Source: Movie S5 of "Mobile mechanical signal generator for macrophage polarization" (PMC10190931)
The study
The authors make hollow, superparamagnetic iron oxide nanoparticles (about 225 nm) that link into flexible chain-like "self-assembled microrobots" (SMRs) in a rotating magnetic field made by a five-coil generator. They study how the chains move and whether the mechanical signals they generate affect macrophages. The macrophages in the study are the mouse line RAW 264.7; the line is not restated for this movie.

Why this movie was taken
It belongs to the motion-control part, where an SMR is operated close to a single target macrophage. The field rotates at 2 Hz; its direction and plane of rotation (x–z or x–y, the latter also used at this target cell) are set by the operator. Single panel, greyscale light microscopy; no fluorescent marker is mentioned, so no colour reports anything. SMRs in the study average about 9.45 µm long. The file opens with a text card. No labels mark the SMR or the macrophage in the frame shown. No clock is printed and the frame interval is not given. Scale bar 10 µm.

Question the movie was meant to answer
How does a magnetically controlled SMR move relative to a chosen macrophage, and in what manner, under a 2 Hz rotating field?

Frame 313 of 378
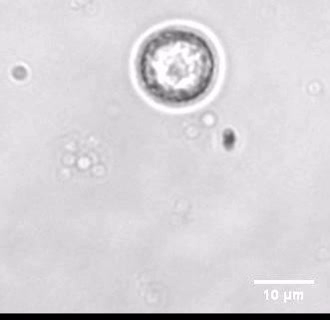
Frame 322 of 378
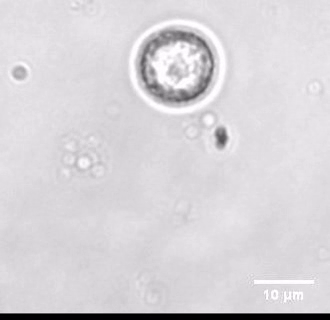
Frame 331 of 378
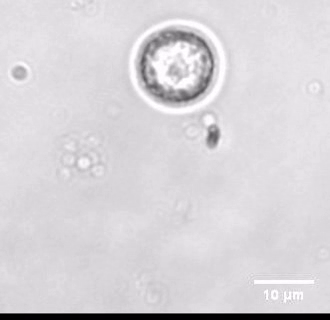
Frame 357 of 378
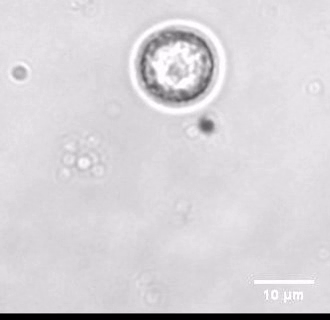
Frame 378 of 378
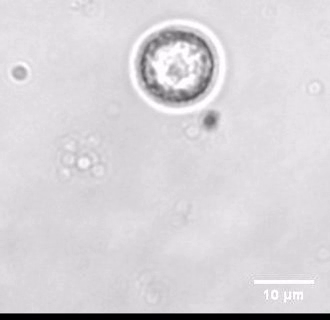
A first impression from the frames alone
The 'fixed point' of rotation coincides with a small stationary body, so the chain may be pinned on it rather than held by the field alone. Seen: the brighter small body stays at one site while the chain abuts it (frames 331-345) and partly covers it (frame 356). From about frame 357 the chain's centre lies within about 1 µm of that site, within about 0.5 µm in frames 367 and 378, and no separate bright body is visible. The chain also looks blurrier there than in frames 313-334. Earlier, without this neighbour under it, the chain drifted by micrometres. Inference: it may have climbed onto, stuck to or been sterically caught by the body, which would supply the pivot and lift it out of focus. The apparent precision of fixed-point rotation, and the chain-to-cell distance of about 4-5 µm, could then be set by debris or a vesicle. Coincidence, with the body simply hidden below a freely spinning chain, remains possible. The notes recorded the covering but not that the pivot matches the body's position.

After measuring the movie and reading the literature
Spinning microrobot rests over debris, not demonstrably pinned
In one movie, a magnetic particle chain ends up spinning over a small speck beside a macrophage, but it had briefly spun just as tightly about 3.6 micrometres away, so the speck is not shown to be what holds it in place.

The tests that would settle this cannot be run: there is no z-stack, no field log, no later release of the chain and no repeat. Everything about the body rests on one chain and one encounter.

The first reader saw that the chain ends up rotating where a small bright body had been, and suggested that the body supplies the fixed point. The coincidence is real. The body, about 1.4 µm across and immobile before contact, is progressively covered, and in frames 363-378 the chain's centre averages 0.44 µm from it.

The pinning idea is not supported. In-plane rotation starts at frame 343, with the chain about 3.6 µm from the body's centre. It spins there for nine frames with an rms wander of 0.26 µm; nine-frame windows over the body give 0.31-0.42 µm. So the body does not make it steadier. The softer outline, offered as evidence of lifting, is already present off the body after the switch.

Some results point the other way. The off-body spin lasts about one turn and then the chain leaves; over the body it stays for at least 16 frames, until the file ends. Its motion there is bounded, though an earlier body-free dwell is bounded to the same extent. The chain is also about 12 grey levels lighter over the body, and a template test weakly favours the body still being beneath it, with imperfect controls. A weak trap or soft stop therefore remains possible.

The in-plane stage is also not at one point. In frames 352-362 the rotating chain advances 3.1 µm towards the cell, then nearly stops over the body. Only 5 of 91 chains in Movie S4 move that far in any ten frames, which makes steering likely, but this is inference. S4 chains rotate with a median nine-frame wander of 0.45 µm, and 24 of 91 drift more than 3 µm. Of those 24, 15 leave no visible spot at their starting site and 9 do; I have no positive control for seeing a body in S4.

The source paper reports in-place rotation in the x-y plane. Figure 4F plots only the approach, and Figure 4E shows a rotating chain with a neighbour beside it rather than under it. The nearest other result, simple rotation of a three-particle swimmer at low frequency (PMC5691125), makes in-place rotation ordinary. What is left is an unreported overlap in one movie: a true coincidence, an unsupported pivot, and low interest.

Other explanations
(a) The body stops or weakly holds the arriving chain, without being needed for in-place rotation (about 25%). For: net motion falls from 0.32 to 0.03 µm/frame on arrival, bounded displacement, lightening of about 12 grey. Against: no reduced wander; a body-free dwell (200-232) is equally bounded. 
(b) True pinning or adhesion giving the pivot, as proposed (about 5%). Against: as tight a spin off the body; blur predates contact; orbit at the rotation period is weak (amplitude 0.12-0.18 µm, R2 0.25 or less). Not excluded, given n = 1 and under two turns. 
(c) Halt by the cell (about 5%). Chain centre 10.7-11.1 µm from cell centre, dark rim at about 6 µm; no contact seen, but a process hidden in the halo is untested. 
Whether the body stays under the chain is unresolved: template coefficient 0.21±0.07 (0 absent, 1 fully visible), decoys -0.06 to 0.09, no-body control -0.19±0.12, synthetic positive 0.80±0.12; uncovered pixels in 366-368 show no excess.

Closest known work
Nearest: PMC5691125 (opened): a three-particle paramagnetic swimmer shows 'simple rotation' below 8 Hz when the field's rotation axis is perpendicular to the surface. Same: in-place rotation at low frequency. Different: three fixed particles, no cell or debris. 
PMC10190931 (opened): the source; in-place x-y rotation in S4 and at the cell in S5; no mention of the body. 
PMC11578324 (opened): fixed-point rotation as a mode of a much larger soft robot in an oscillating field; different mechanism. 
PMC9586970 (opening passages read): rollers lose efficiency under confinement; not pinning on a particle. 
Left as new: only the overlap with the body in this one movie, and an unproven stop. Six searches found no report of a rotating chain pivoting on debris beside a cell.

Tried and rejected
Lower scatter over the body: not found. Blur from lifting onto the body: appears at the plane switch instead. Orbit at the rotation period: weak on the body, similar off it. Body visible at uncovered pixels, 366-368: 3-8 pixels, no excess; inconclusive. Template regression for a hidden body: weak positive with imperfect controls. Vacated ground in S4: 15 of 24 clear, 9 with a spot, no positive control. Artefacts: no repeated frames by frame difference; image shift about 0.5 px or less. S1-S3 viewed only.

